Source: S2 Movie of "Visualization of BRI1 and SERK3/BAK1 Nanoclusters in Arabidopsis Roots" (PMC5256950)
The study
The authors image the brassinosteroid receptor BRI1 and its co-receptor SERK3/BAK1 in living Arabidopsis thaliana root epidermal cells, and test whether hormone depletion or addition affects their distribution and interaction at the plasma membrane.

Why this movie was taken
It follows BRI1-GFP in roots given the hormone brassinolide (BL; the methods give 1 µM for 1 h). The caption does not state which BRI1-GFP line was used (near-endogenous or about threefold overexpressed; the text suggests the latter) or whether brassinazole, a hormone synthesis inhibitor, was given first. Single grey-scale panel: brightness is GFP fluorescence, reporting the tagged receptor. Imaging is by variable-angle epifluorescence microscopy, which lights a thin layer at and just beneath the outer cell surface, in the root elongation zone. The methods give one frame every 100 ms, so 500 frames is about 50 s; no clock is printed. Scale bar 10 µm. Two white arrows are drawn on the frames; the paper does not say what they mark.

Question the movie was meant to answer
How is BRI1-GFP signal distributed at and near the cell surface in the presence of BL, and how does it behave over time?

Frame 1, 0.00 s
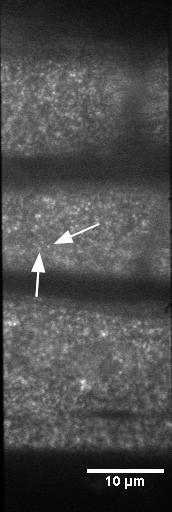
These are epidermal cells of the root elongation zone, seen at their outer plasma membrane, where BRI1 senses brassinosteroids. From other work, BRI1 binds hormone with its extracellular domain and pairs with SERK3/BAK1; the two kinases activate each other and signal through BZR1/BES1 to growth genes. BRI1 also cycles: clathrin-coated vesicles carry it to the trans-Golgi network/early endosomes, from which it returns to the surface or goes to the vacuole for degradation. Brassinolide was probably added well before filming, so the movie should probe receptor behaviour in hormone's presence rather than the onset of a response.

BRI1-GFP is already abundant at the surface of neighbouring cell files, as a dense carpet of fine, uneven puncta over a diffuse background. The receptor is therefore not spread uniformly, though each spot is near the resolution limit and could hold many molecules. The dark bands are probably where membranes curve away from the thin lit layer at cell borders. A few larger, brighter bodies in the lowest cell may be endosomes just beneath the membrane, or receptor clusters within it; their movement should help distinguish these. The arrows point to small spots in the middle cell. One frame cannot show turnover, or whether hormone altered this pattern.

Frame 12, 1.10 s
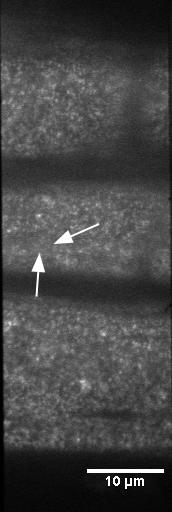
Most BRI1-GFP stays where it was over this second, so the receptor pattern at the surface is largely held in place. The brighter patches in the lowest cell keep their positions and rough shapes, showing no directed run. That leans slightly toward membrane clusters or tethered compartments, though an endosome can also pause this long. Membrane proteins move slowly in plant cells, where the cell wall helps restrain their clusters (shown for other proteins in PMC6601011).

The finer puncta are less constant, and both arrowed spots in the middle cell are lost within the second. One holds still for about half a second and then drops out in roughly a tenth of a second; the other, fainter at first, brightens slightly at 0.5 to 0.7 s and is gone by about 1 s. Neither is seen to travel. Each may have been a small receptor group that dispersed, bleached or shifted out of the thin lit layer. Clathrin-mediated uptake typically takes many seconds, so losses this brief do not show endocytosis. The overall dimming, about a tenth, is probably bleaching rather than receptor loss.

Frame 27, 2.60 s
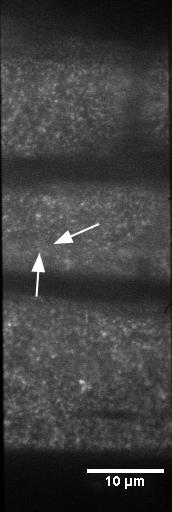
BRI1-GFP remains held in place at the surface, and some of its small puncta prove more durable than their flicker suggested. In the lowest cell, a group of three small spots fades together partway through the interval, then reappears at nearly the same positions by its end. Receptor that had dispersed or been internalised would be unlikely to return to the same three places together, so these probably are anchored membrane clusters or docked vesicles that stayed put. Because the large bright patch softens at the same time, a slight focus shift or image noise is a likely cause of the dip.

That patch has not travelled, although its lobes look sharper. Plant endosomes often move a micrometre or more in this time, so its stillness further favours a membrane cluster or tethered compartment, without excluding a paused endosome. The arrowed spots remain indistinct. No uptake or delivery is evident, and hormone's contribution cannot be judged without a control.

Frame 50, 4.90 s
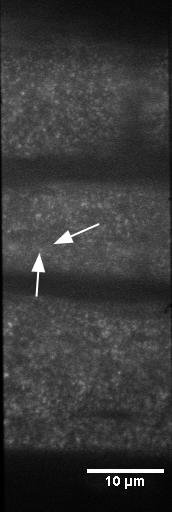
One of the larger BRI1-GFP bodies in the lowest cell loses signal where it sits, while much of the surrounding receptor carpet persists. The body thins into a small hook and its contrast against the carpet falls by about a quarter to a third, with an extra dip in the last frame, yet it stays well above the carpet and shows no sideways run. Another bright body, near that cell's left edge, brightens toward the end, so neither bleaching nor a focus change across the whole cell easily explains the loss. Part of the hook may have tilted or sunk out of the thin lit layer, or some receptor may have left a membrane cluster; its fixed position still suits a cluster or tethered compartment better than a travelling endosome.

The three small spots I called durable now fade, and not together: one is gone by about 3.5 s while the other two weaken more slowly and unevenly. That makes a shared focus dip a less complete explanation and suggests some independent receptor behaviour, though they are close to the noise. None of these losses demonstrates endocytosis or an effect of brassinolide.

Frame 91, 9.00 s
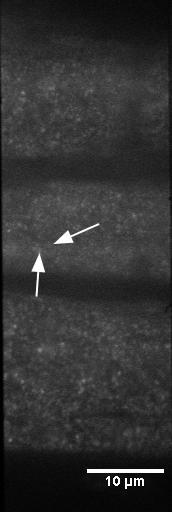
The hooked BRI1-GFP body in the lowest cell holds its place and brightens again, to a maximum at about 7 s, before weakening by the end. Its shape is preserved throughout, so the earlier fall was not lasting loss by dispersal or uptake. A membrane-associated cluster, or a tethered compartment bobbing slightly in and out of the thin lit layer, would explain this better. A small compact receptor spot a few micrometres away also stays fixed and bright for the whole four seconds.

Other receptor-bearing bodies in that cell turn over faster. The one near its left edge peaks at about 5.7 s, dims, lingers until about 7.5 s and is weak by 8.4 s; it may have moved inward or left the field. A pair of small spots appears mid-cell late on, followed just before 9 s by a brighter body about 3 µm away. These could be mobile endosomes, but their appearance does not show where they came from or any delivery to the membrane.

The fine carpet remains but its puncta gradually rearrange, and it dims, probably by bleaching. No brassinolide effect is separable.

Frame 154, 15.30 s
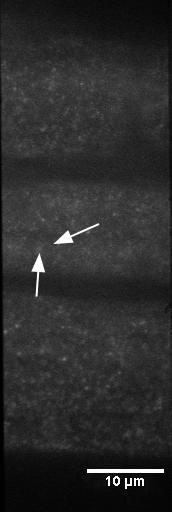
BRI1-GFP at the surface now separates into populations with different persistence. In the lowest cell, one small spot near the left edge is recognisable through all six seconds, and another, first distinct at about 10 s, stays nearly in place and is brightest near the end. These receptors are probably in stable membrane clusters or long-docked compartments. A third spot creeps sideways by about 0.8 µm over six seconds. At roughly 0.1 µm per second, it is far slower than typical streaming endosomes.

The larger bodies are less durable. A bright mid-cell body stays put for about two seconds and fades between 10 and 11.2 s, leaving a diffuse glow beside its former position, which may come from receptor-bearing membrane deeper in the cell. The hook loses its shape by about 11.5 s, leaving a faint spot that creeps the same way as the third spot, while the stationary spot nearby does not. A local movement of the membrane, or of cortex beneath it, may carry both; dispersal or a change of depth could account for the rest of the hook. Gradual dimming of the carpet is probably bleaching. None of this shows completed endocytosis or a brassinolide effect.

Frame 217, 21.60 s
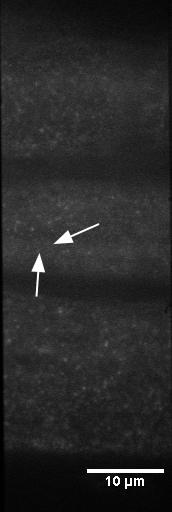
The most stable BRI1-GFP population in the lowest cell remains anchored. At least three small receptor spots hold position to within a few tenths of a micrometre for about six seconds, and a fourth, near the cell's upper border, sharpens by 17.4 s and then stays put. One of the three is the spot that crept earlier, now almost stationary. The mid-cell spot first seen at about 10 s was brightest near 15 s and dims unevenly without travelling. That course could suit receptor gathering in a clathrin-coated pit, which typically lasts about ten to tens of seconds, but bleaching or small depth changes could also weaken a stable cluster, and the spot has not disappeared.

Other receptor signal is less settled. A small spot near the left edge fades within about two to three seconds. A bright body reappears for about a second, near 18 s, at the very place where the mid-cell body faded at about 11 s. A compartment returning to a fixed site just beneath the membrane would explain this well, though a new arrival at the same docking place would look alike. The diffuse glow persists there while changing shape. The carpet otherwise persists, and brassinolide's contribution remains unresolved.

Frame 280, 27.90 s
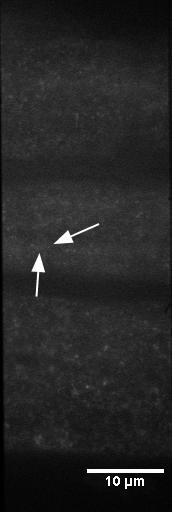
Part of the BRI1-GFP in the lowest cell stays confined while neighbouring receptor structures turn over within seconds. The spot that crept and then settled remains recognisable throughout, stationary for about three seconds and then creeping back roughly 0.4 µm. An elongated body beside it keeps its place but changes shape, appearing two-lobed at times. These are probably confined clusters or tethered compartments.

The mid-cell spot that appeared at about 10 s is lost by about 24 s, after some 14 s in nearly one place. Endocytic adaptor and dynamin-related proteins stay at the surface of root cells for about 13 to 16 s (PMC5401915), so receptor held in an endocytic pit is a fair guess, but bleaching or a shift in depth would end it in the same way. The spot near the upper border also fades by 23.7 s. Another spot fades then, and receptor reappears within about 0.5 µm at 27.9 s. About 1.3 µm from the lost mid-cell spot, a bright spot emerges within half a second at about 25 s, shifts by under 0.5 µm, and fades by about 28 s. That brief visit could be an endosome approaching and leaving the surface, or a transient cluster; neither exocytosis nor uptake is demonstrated.

The diffuse glow also fades, and brassinolide's contribution remains unresolved.

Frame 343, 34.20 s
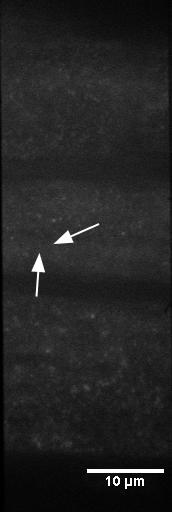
BRI1-GFP in the lowest cell still combines anchored and transient structures. One small receptor body, the spot that crept earlier, holds its place for all six seconds, flickering. Its neighbour, about 2 µm away, also stays put, is still bright at 33.2 s, then weakens within about a second into a faint smear. That drop could be detachment from the surface, dispersal, or a dip out of the lit layer, and earlier recoveries here make uptake too strong a conclusion.

At 31 s, a faint curved strand of signal, roughly 3–4 µm long, extends from this neighbour, weakens, and is partly visible again at 34.2 s. Puncta had lined up along much the same path earlier, at about 14 to 22 s, so this is unlikely to be a chance row or one passing tubule. In cotyledon epidermis, BRI1 clusters often form such pearl chains over actin filaments (PMC5383397); a row of clusters above a cortical strand is my guess here, with uneven membrane an alternative.

Another spot, higher in that cell, spreads and fades by 32.1 s, while near the upper border a receptor spot appears by then and sharpens nearly in place. Several middle-cell puncta also become clearer late on, though not at the arrow tips. Arrival from inside or local clustering could explain these; neither is specific to brassinolide.

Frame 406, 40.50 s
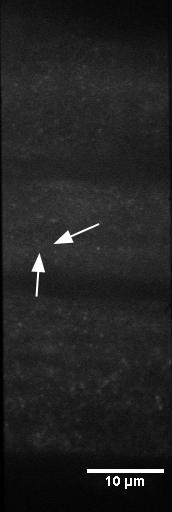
BRI1-GFP continues to turn over locally while some of its structures stay confined. In the lowest cell, the receptor body called anchored is recognisable to the end but shrinks, dims and creeps about 0.5 µm. The neighbour that had weakened to a smear recovers in the same place, peaks at about 36 s, fades again by 37 s and then stays as a faint signal. Its earlier drop was therefore not lasting loss by uptake; slight dips out of the lit layer, or a loosening and regathering cluster, fit better. Such short, slow displacement suits tethered compartments or confined clusters better than endosomes carried along actin.

The spot near that cell's upper border fades while creeping sideways and is indistinct at about 35.5 s. A spot sharpens about 0.7 µm away by 37.4 s, in line with that creep, so it is probably the same structure. A mid-cell spot fades within a second, leaving a stationary diffuse glow, perhaps because it moved deeper. New receptor spots become distinct too: an elongated, two-part body near the right edge from about 36 s, which gains signal while the carpet dims, and a left-side spot at 39.4 s. They could be arriving endosomes, new clusters, or membrane shifting into the lit layer.

Overall dimming, probably bleaching, makes late losses harder to interpret; brassinolide's contribution remains unresolved.

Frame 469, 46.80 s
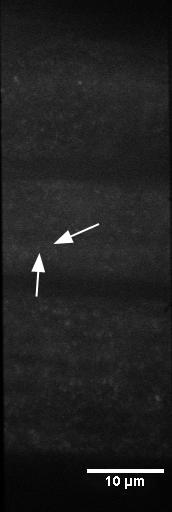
BRI1-GFP structures in the lowest cell are mostly becoming fainter and less distinct, but one gains signal. The upper part of the two-part body near the right edge stays in place and rises well above its earlier brightness, peaking at about 46 s while the surrounding carpet dims; its lower part fades after about 41 s, so the body ends more compact. Bleaching cannot produce such a rise. Receptor gathering there, a compartment coming closer to the membrane, or the membrane shifting into the lit layer could. The anchored mid-cell spot holds position to within about 0.3 µm, varying in brightness, and is only faint at the end. An oblique row of puncta, present at 40.5 s, breaks into separate spots and loses its line by about 44 s, as a row of clusters would more readily than a single tubule.

Compact receptor spots become distinct in the uppermost cell from about 43 s. One near its left edge stays put for almost four seconds. Another, about 8 µm away, brightens from about 44 to 46.8 s at a nearly fixed site. A middle-cell spot, clear at 45.8 s, is gone a second later. Endosomes reaching the surface could do this, but delivery is not shown. Bleaching probably explains much of the lowest cell's fading, and brassinolide's contribution remains unresolved.

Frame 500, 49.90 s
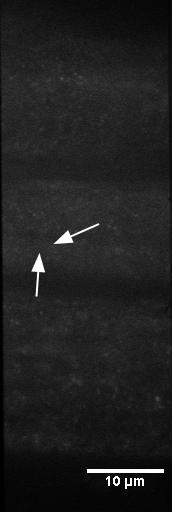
BRI1-GFP becomes locally more clustered in the uppermost cell as the movie ends. The receptor spot that had brightened there by 46.8 s dims at 47.3 s, recovers in the same place by about 47.8 s and is still visible at 48.4 s. That favours a confined cluster or docked compartment over a passing endosome, though it does not show how the spot arrived. The spot near that cell's left edge fades at about 47.6 s. By 48.9 s other spots lie beside the first, and by 49.4 s a loose group spans about 2 µm, still present but fainter at the end. A separate spot about 2 µm away appears at 48.9 s and stays fixed, while another lasts under a second. Several endosomes reaching the surface together could produce this, as could a small local shift in membrane depth; no spreading flash marks fusion.

In the lowest cell, the receptor body near the right edge remains anchored, and the dim mid-cell spot is distinct again, now as part of a blurred patch. That spot can be followed from about 9 s, roughly 40 s within about 2 µm, so some receptor stays confined far longer than the endocytic pits known in roots. With brassinolide present throughout, BRI1 remains a dimming carpet with confined and transient structures, but hormone's effect cannot be judged without a control.

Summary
BRI1 senses brassinosteroids at the epidermal plasma membrane. From other work, it signals with SERK3/BAK1 and cycles through endosomes. Here, with brassinolide present, BRI1-GFP begins as a dense, uneven carpet at the surface of neighbouring cells, with a few larger bodies in the lowest cell (0 s). Most of the pattern stays in place over the first second, though both arrowed spots vanish within it. One large body thins to a hook, brightens again at about 7 s and loses its shape by about 11.5 s. Several bodies dim and return at the same site (18, 36 and 48 s), so a disappearance need not mean uptake. One mid-cell spot lasts about 14 s (10–24 s). Another can be followed from about 9 s to the end, creeping within about 2 µm, while others come and go within a few seconds. Late on, a body near the right edge of the lowest cell gains signal (35–46 s), and spots appear in the uppermost cell (43–49.9 s). The carpet falls to roughly 27–38% of its starting signal. Bleaching is the likeliest cause, but focus change or receptor removal may contribute. Neither endocytosis nor delivery to the membrane is demonstrated.

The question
The movie answers this partly. With brassinolide present, BRI1-GFP forms a heterogeneous carpet of fine puncta, plus fewer, larger bodies at or just beneath the membrane; 0 s shows this best. Over time, the fine pattern gradually rearranges. Some structures remain confined for ten to about forty seconds (mid-cell spot, 9–49 s; right-edge body, about 36 s to the end), while others fade, return or appear within seconds (17.6–18.4, 25–28, 34–37 and 43–49.9 s). Long directed runs were not resolved. Dimming limits what the later frames show about abundance, and membrane clusters cannot be separated from docked endosomes. The study's movie without brassinolide also shows a dense punctate carpet. Its pattern seems to change somewhat faster, but it is noisier, and the two brassinolide movies differ from each other even more, so the difference cannot be credited to hormone. In other work on cotyledons, brassinolide slowed lateral movement of BRI1 clusters within 30 min (PMC5383397); this movie alone cannot test that in roots.

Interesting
1. The dimmed carpet does not visibly refill (0 versus 21.6 and 49.9 s). Surface receptor may exchange slowly with unbleached pools, but continuous illumination could hide recovery. Confidence is low. Bleaching a small patch and imaging its recovery sparingly would test this.

2. Some late structures do more than stand out against a dim carpet: the right-edge body's signal above its surroundings rises about threefold from 34 to 46 s. It may gather less-bleached receptor arriving from deeper in the cell; local clustering or a shift into the lit layer would look the same. Confidence is moderate for the gain and low for its cause. Photoconvertible BRI1, converted only at the surface, would distinguish new arrivals, and an endosomal marker such as VHAa1 would help identify their carriers.

3. Some receptor bodies stay confined for up to about forty seconds while close neighbours vanish, and a few in one part of the lowest cell creep the same way at about 0.1 µm per second (9–15 s). Puncta also line up repeatedly along one oblique path (14–22, 31 and 40.5 s). Anchoring to a shared, slowly moving cortical structure could explain all three. Confidence is moderate for the behaviour and low for its cause. Two-colour imaging with clathrin light chain, an endosomal marker or an actin marker could identify each class; mild plasmolysis or actin disruption could test what holds them.

